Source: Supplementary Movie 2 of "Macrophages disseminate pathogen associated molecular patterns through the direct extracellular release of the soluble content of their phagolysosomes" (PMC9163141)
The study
The authors use live imaging of primary mouse macrophages to follow what happens inside phagolysosomes, the acidic digestive compartments that hold swallowed particles.

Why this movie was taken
It is part of the basic description of pH in individual phagolysosomes. Macrophages grown from mouse bone marrow have taken up paraformaldehyde-fixed budding yeast (Saccharomyces cerevisiae) carrying three dyes. CFSE (green) is brighter at neutral pH and dim in acid; pHrodoSE (red) is brighter in acid; AF647SE (magenta) is a reference dye that is not meant to respond to pH. Four panels show the same field: brightfield (top left), AF647SE (top right), CFSE (bottom left), pHrodoSE (bottom right). White arrows mark a position in the three fluorescence panels. The matching figure was filmed by confocal microscopy at 37 °C, 45 min to 3 h after uptake. The printed clock runs from 00:00 to 00:09, probably hours:minutes as in another movie of the set. Scale bar 10 µm.

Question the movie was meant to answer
How does the pH around the yeast in a single phagolysosome behave over time?

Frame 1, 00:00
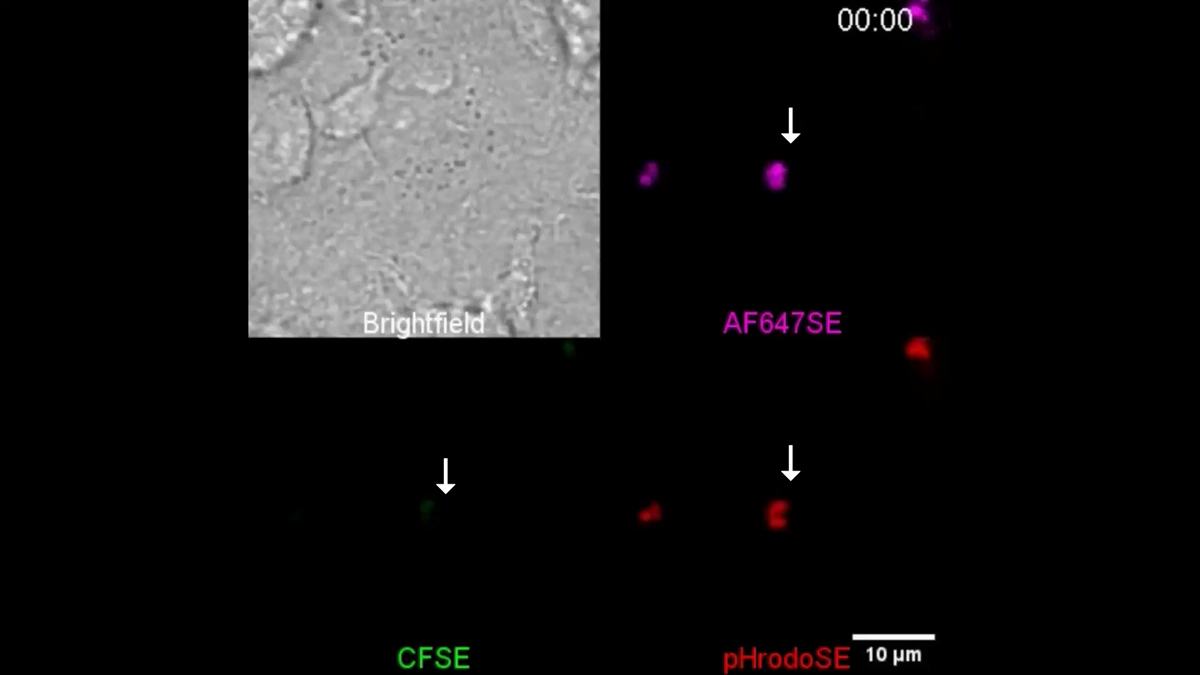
Macrophages have swallowed dead yeast and enclosed them in phagolysosomes, made when the phagosome fuses with lysosomes. In macrophages generally, the V-ATPase in this membrane pumps protons inward, counter-ion fluxes limit the opposing voltage, and protons leak back out or are consumed by reactions in the lumen [PMC7829662]. The balance of these sets the pH at which lysosomal hydrolases work. Because the yeast are fixed, they cannot actively resist acidification, so a pH change should mainly reflect what the macrophage does. The dyes' succinimidyl esters bond to amines on yeast proteins, making each particle a pH sensor; AF647SE shows how much dye-bearing yeast is in focus. The experiment asks whether a single compartment, once acidified, holds its pH or lets it vary.

At this moment the compartment near the arrow is acidic: its yeast, about 3.5 µm long, is bright for pHrodoSE and barely visible for CFSE, while strong AF647SE shows that it is present and in focus. pHrodoSE shows two lobes of similar strength, whereas AF647SE and the trace of CFSE favour one of them, so two pieces, or a mother and bud, may differ in dye load or pH. Two other labelled particles, a two-lobed one about 15 µm away and one at the field's edge, are also acidic. Bleached or digested CFSE could look dim too, but would not explain the strong pHrodoSE. One frame cannot say whether the acidity is stable, and without calibration no pH value can be assigned.

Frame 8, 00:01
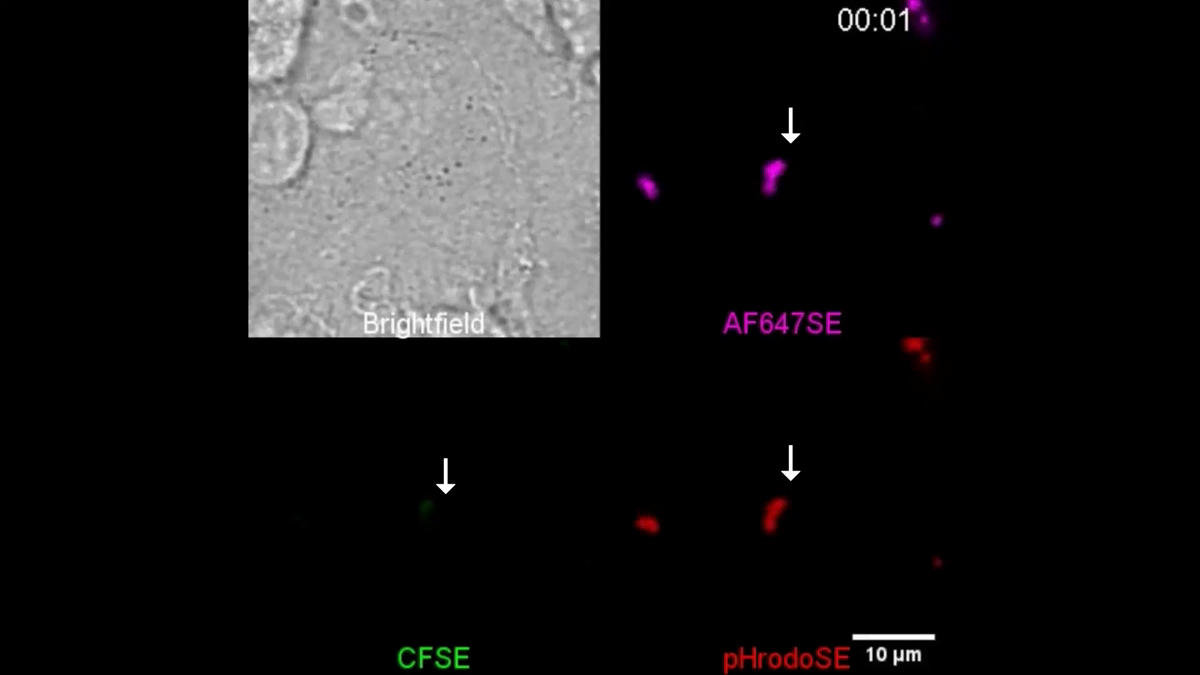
The phagolysosome near the arrow stays acidic over this minute while its contents change shape or turn: the dyed yeast material goes from a compact body to a bent one about 4 µm long. AF647SE and pHrodoSE take on the new outline together while CFSE stays barely visible, so this reflects where the material lies rather than a clear pH shift. The neighbouring particle also reorients and stays bright for pHrodoSE.

In macrophages generally, dynein and kinesin pull phagolysosomes along microtubules, which could turn them this way. A fixed yeast wall is fairly stiff, so rotation of a budded or partly broken yeast is more likely than stretching, though a change in the confocal slice could look similar. The macrophages' outlines also shift in brightfield, so cell movement may contribute. A small particle with AF647SE and weak pHrodoSE has come into view at the far side, probably moved into the plane rather than newly swallowed.

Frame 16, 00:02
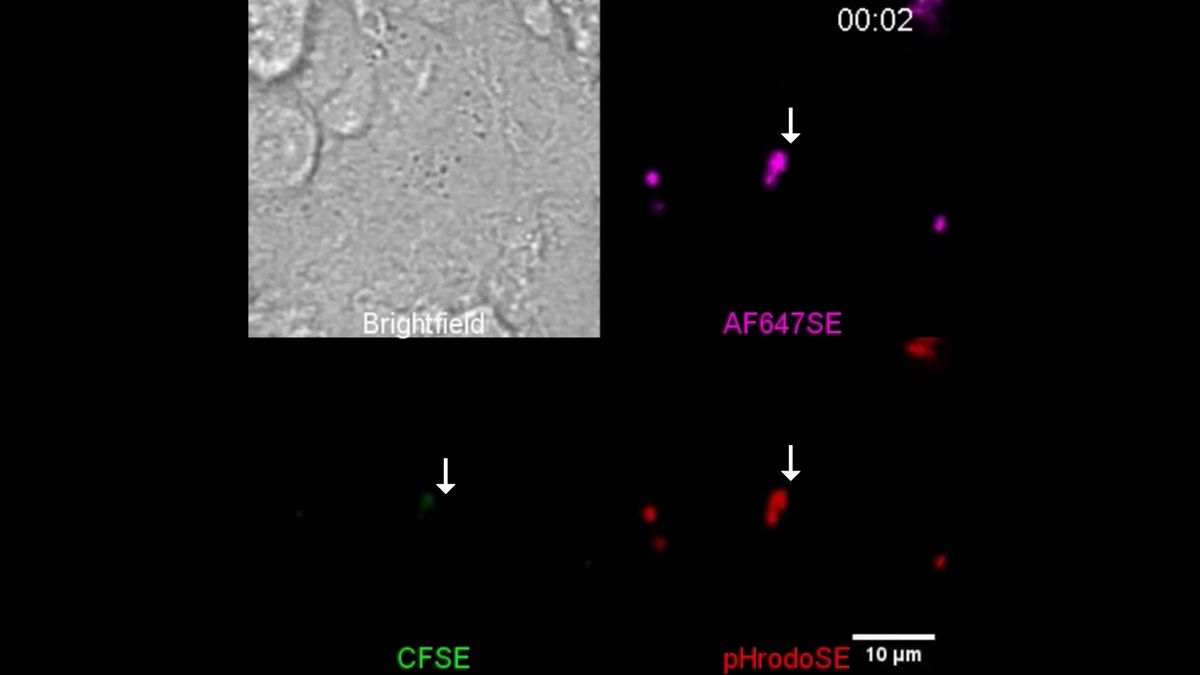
The phagolysosome near the arrow remains acidic: its yeast is still strong for pHrodoSE, and CFSE stays faint although its peak rises by about 40%. AF647SE rises only slightly, so focus measured by that dye does not fully account for the gain, but pHrodoSE also brightens, by roughly a quarter overall. Proton loss should dim pHrodoSE, so more of the yeast lying in the slice is the likelier cause. The material has shifted by about 1 µm and now has a broad and a narrow lobe, which fits a turning budded yeast or two touching pieces.

The neighbouring particle, two-lobed from the start, now appears as two spots about 3.5 µm apart, one dimmer, and both carry AF647SE and pHrodoSE. Both pieces are therefore still in acidic surroundings. They may be separate yeast or fragments that moved apart, or the macrophage may have divided the compartment, since phagolysosomes in general undergo fission; no membrane is labelled here to show it. The far-side particle brightens in AF647SE and pHrodoSE together, so it has probably moved further into focus rather than acidified.

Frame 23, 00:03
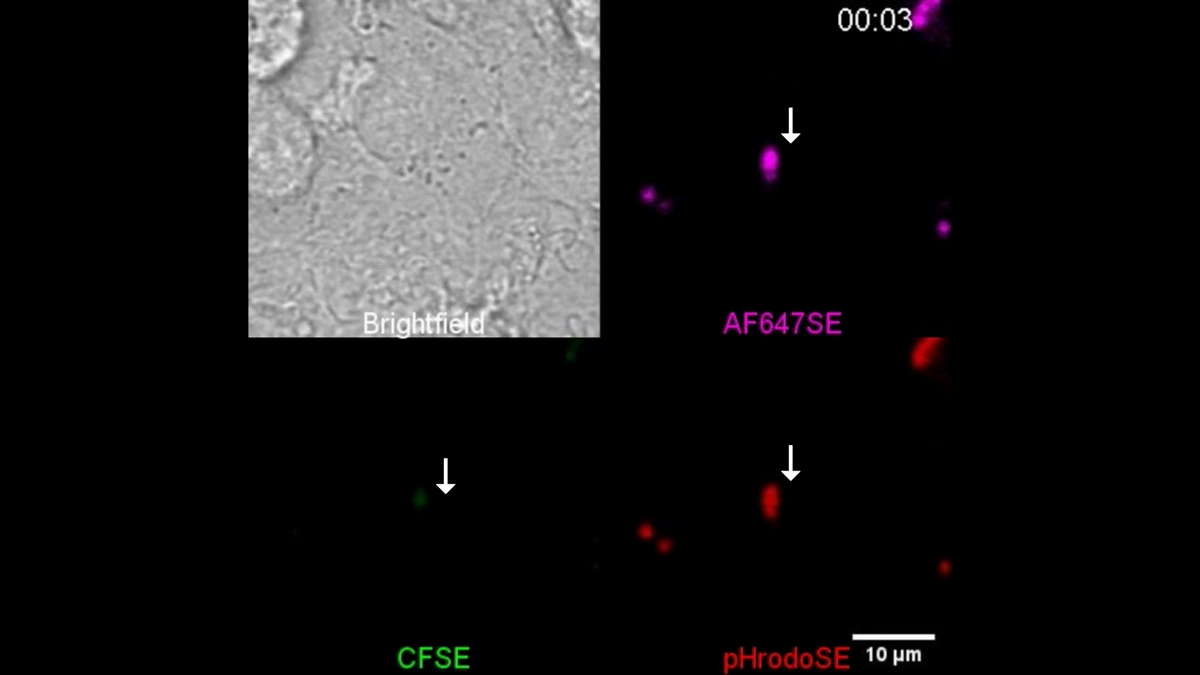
The phagolysosome near the arrow holds its acidity while it continues to turn and shift by about 1 µm. Its yeast now lies as an upright oval with a small dim lobe, still strong for pHrodoSE, and the faint CFSE has not climbed further, so the slight gain noted earlier does not develop into an alkaline shift. Proton pumping and leak are probably near balance here, though a small drift would be invisible without calibrated ratios.

The neighbouring pair swings round and closes from about 3.5 to 2.5 µm. This weakens my earlier suggestion of fission, and fits two pieces sharing a compartment or two vesicles jostling together. The dimmer piece gains pHrodoSE with little AF647SE gain, which could mean further acidification, but the small moving pieces may also sit differently in focus in each channel.

The edge particle brightens in all three dyes, CFSE included, as expected from more yeast entering focus rather than a pH change. In brightfield, the macrophage borders rearrange, probably by membrane ruffling.

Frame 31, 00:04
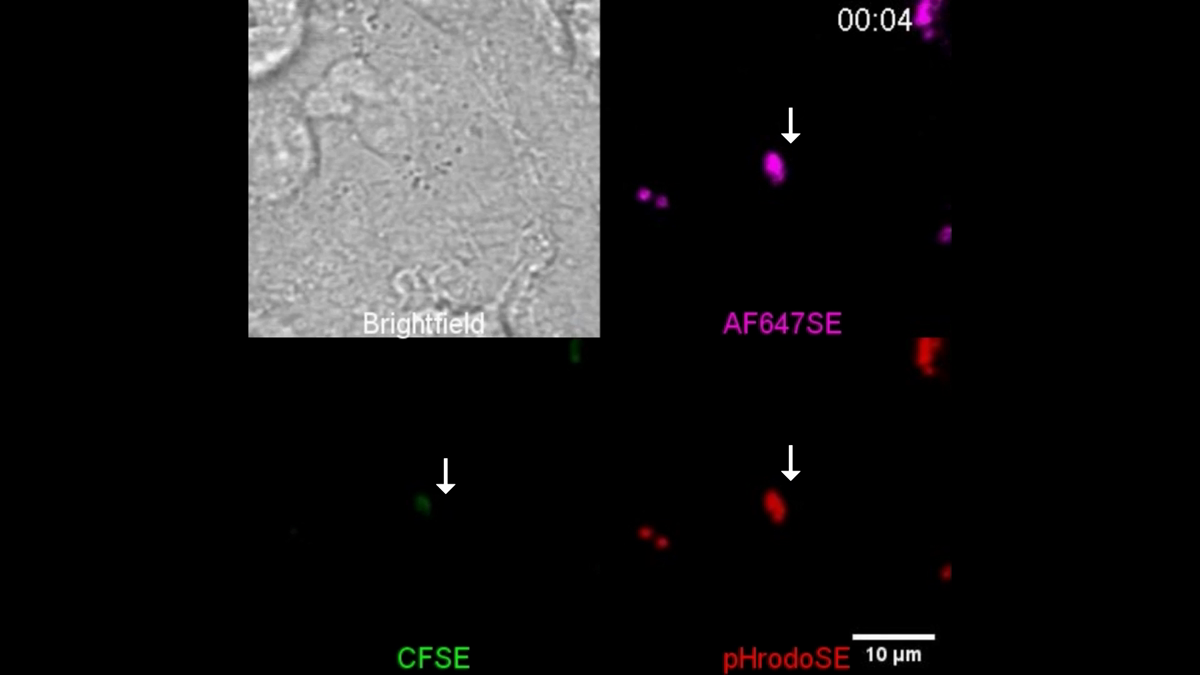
The phagolysosome near the arrow stays acidic through another minute. Its yeast tilts and moves by less than 1 µm, while pHrodoSE stays strong and CFSE remains faint. CFSE does gain, its peak rising by about a third, in the body that is also brightest for AF647SE; the other two dyes rise by only about a tenth. A small loss of protons is therefore possible, but pHrodoSE does not fall as that would predict, and focus can differ between channels in a tilting particle. The dimmer lobe is now drawn closer to the main body in AF647SE, as expected if a budded yeast or two attached pieces turn within the slice. The macrophage is moving this compartment without a clear loss of acidity.

The neighbouring pair keeps its spacing, about 2.4 µm, which supports two pieces that travel together. Its dimmer member gains AF647SE while pHrodoSE no longer rises relative to it, the reverse of the last step. The further acidification I raised then now looks unlikely; changing focus between channels explains both steps better, since CFSE stays nearly absent.

The edge particle shows a small extra lobe in AF647SE and pHrodoSE, probably a piece turning into view. In brightfield, macrophage margins spread into broader folds, consistent with continued ruffling, so whole-cell movement may be shifting these compartments too.

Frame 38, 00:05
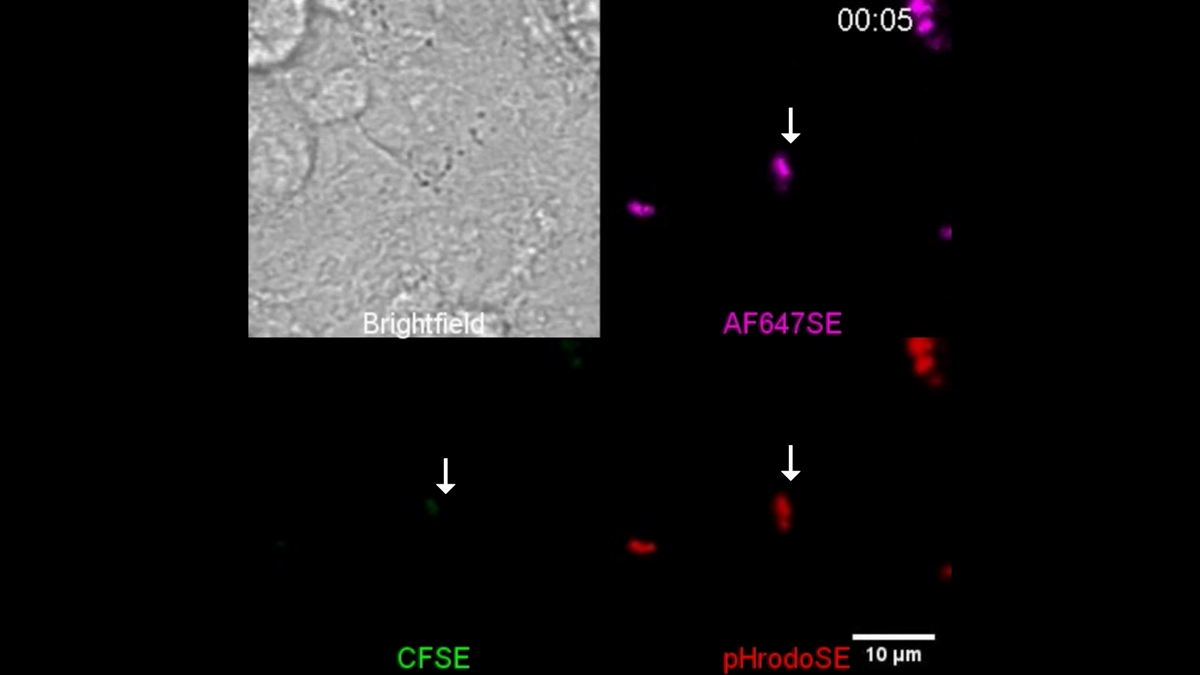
The phagolysosome near the arrow is still acidic as it moves about 1 µm. All three dyes dim together, CFSE by more than half, AF647SE by about 40% and pHrodoSE by about 30%, so less yeast in focus explains most of the CFSE loss without further acidification. At least part of the CFSE gain in my last note was therefore probably also focus. The dimmer lobe stands out again, clear in pHrodoSE but weak in AF647SE and almost without CFSE. It has leaned this way since the start, so it could be more acidic than the main body or carry a different dye load, though a turning particle sampled differently in each channel would look similar.

The neighbouring pair moves about 2 µm and closes from 2.4 to roughly 1.1 µm, touching while both pieces keep pHrodoSE. Staying together through this move favours a shared compartment or tethered vesicles over completed fission, but only a membrane marker could decide. The edge particle now resolves into several acidic pieces, probably clustered yeast or fragments. In brightfield, a macrophage margin rounds up and the folds at another cell border fade, so cell remodelling continues around these compartments.

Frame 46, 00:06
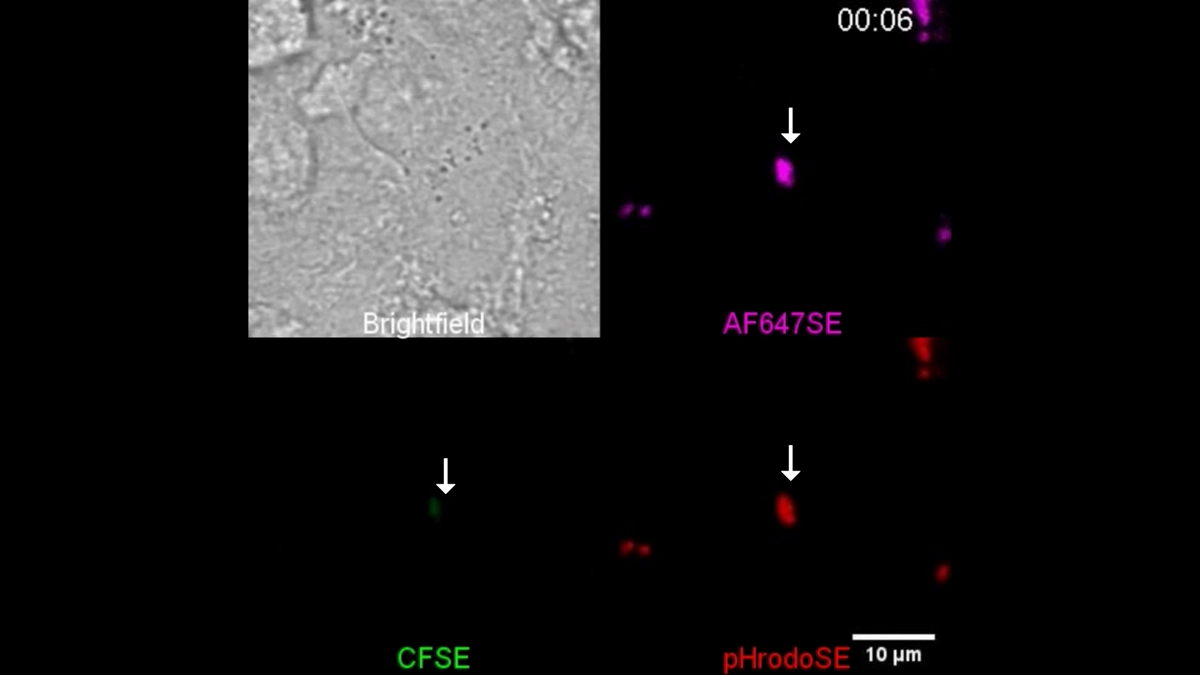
The phagolysosome near the arrow remains acidic while its yeast turns again, moving less than 1 µm. The material now forms one compact oval about 4 µm long in which the dimmer lobe is no longer distinct, as expected of a turning particle. Yet the end where that lobe lay is still relatively rich in pHrodoSE and poor in CFSE for its AF647SE. This persistence through several orientations keeps alive the idea that it is the more acidic part, or differs in dye load. CFSE recovers slightly as AF647SE and pHrodoSE brighten, so more yeast in focus explains the gain better than proton loss.

The neighbouring pair reopens from about 1.1 to 2 µm. Its pieces dim in all three dyes, as expected if they tilt or leave the focal plane, with pHrodoSE still far above CFSE. Their reversible spacing fits pieces jostling in one compartment or tethered vesicles; it shows no one-way split. The edge cluster also loses all three signals, probably by moving out of the slice. In brightfield, a rounded macrophage margin turns angular and dark granules spread out near the marked yeast, so the cytoplasm is still rearranging while acidity persists.

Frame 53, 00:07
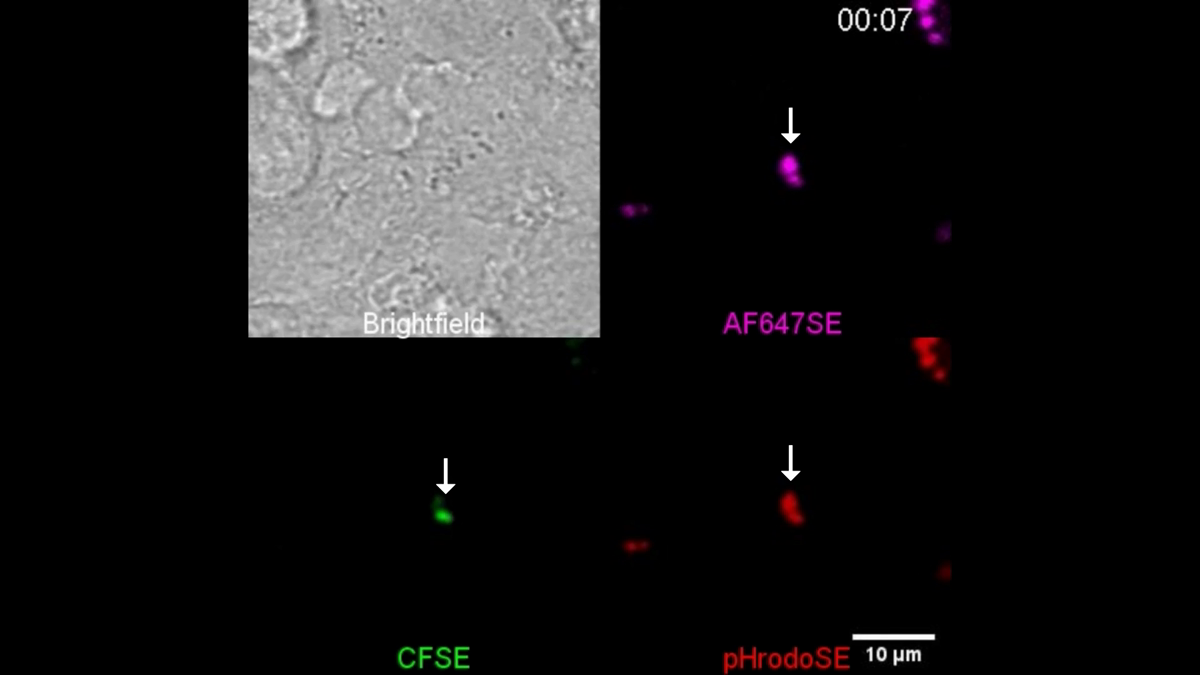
The phagolysosome near the arrow now gives its first strong sign of losing acidity. CFSE peaks about sevenfold higher in the dimmer lobe of its yeast and stays faint in the main body. Focus alone cannot explain this, because AF647SE in that lobe does not rise. Until now this lobe was the part with least CFSE for its AF647SE, so it may have gone from the more acidic part to the less acidic.

A sudden proton leak, stalled V-ATPase pumping, or opening onto a less acidic space could each raise pH within a minute. In other macrophages, acidic phagosomes holding growing Candida show brief pH flashes attributed to membrane tears that can be repaired [PMC6134096]; fixed yeast cannot grow, so any breach here needs another cause. pHrodoSE does not visibly fall in the same lobe. In the companion movie of bacteria, however, two touching cocci show a similarly large, single-reading CFSE flash with only a modest pHrodoSE deficit, so the missing fall is weak evidence against a pH rise. Channels captured at slightly different moments, or a CFSE-rich fragment turning into view, remain possible.

Protons should even out quickly within one lumen, so the contrast between lobes suggests two compartments, or else unequal dye loading. The neighbouring pair sits about 1.8 µm apart with CFSE still absent, and the edge cluster regains all three dyes together, so the flash is not shared.

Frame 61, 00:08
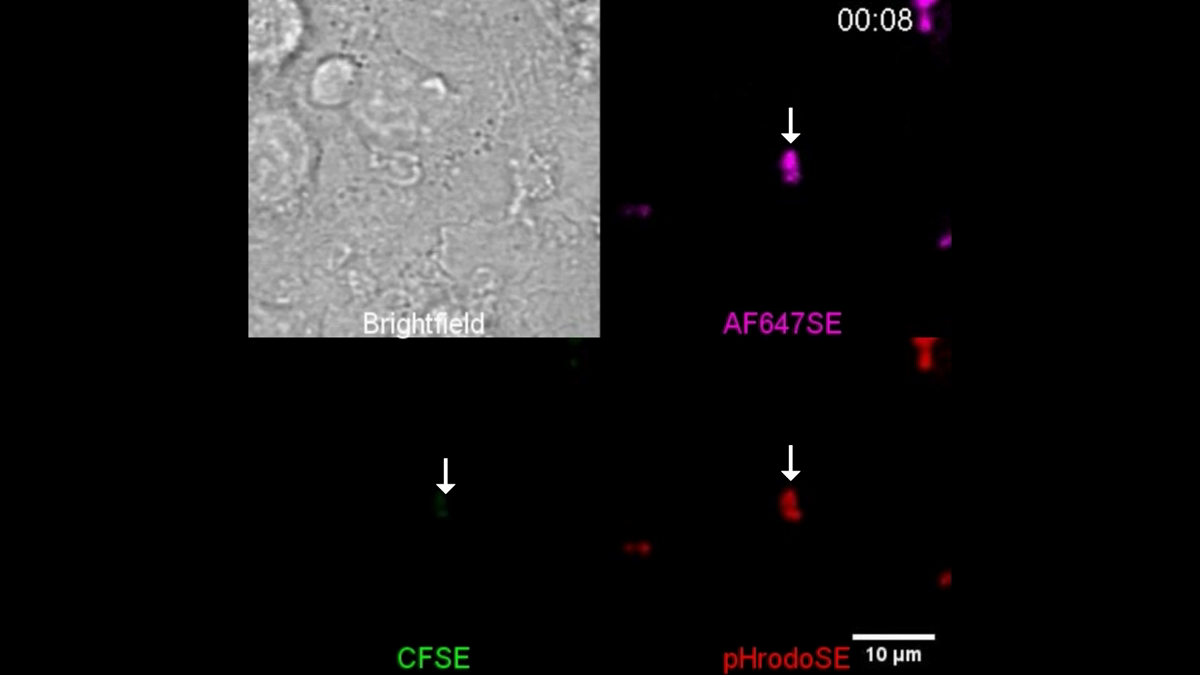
The phagolysosome near the arrow returns to an acidic pattern within about a minute, so the alkaline sign was brief. CFSE in its dimmer lobe falls by about nine-tenths, while AF647SE still shows that lobe and pHrodoSE stays strong there. A faint, separate CFSE spot remains in the lobe, where little was visible before the flash, so recovery may not yet be complete. The lobe is still in focus in both other dyes, which weakens my idea that a CFSE-rich fragment had rotated into view, although the yeast has turned and a small fragment could have left the slice.

If the flash was a real pH rise, protons were probably lost in a short leak or opening, then restored by V-ATPase once it closed. Other macrophage phagosomes have re-acidified after brief flashes, which was read as membrane repair [PMC6134096], but nothing here labels damage, repair or release of contents. The unchanged pHrodoSE allows a partial or very short excursion more easily than a long, fully neutral one.

The neighbouring pair stays acidic without CFSE, so no shared pH swing occurred. In brightfield, macrophage margins curl into new folds, one close to the marked yeast, evidence of continuing membrane activity but not of its cause.

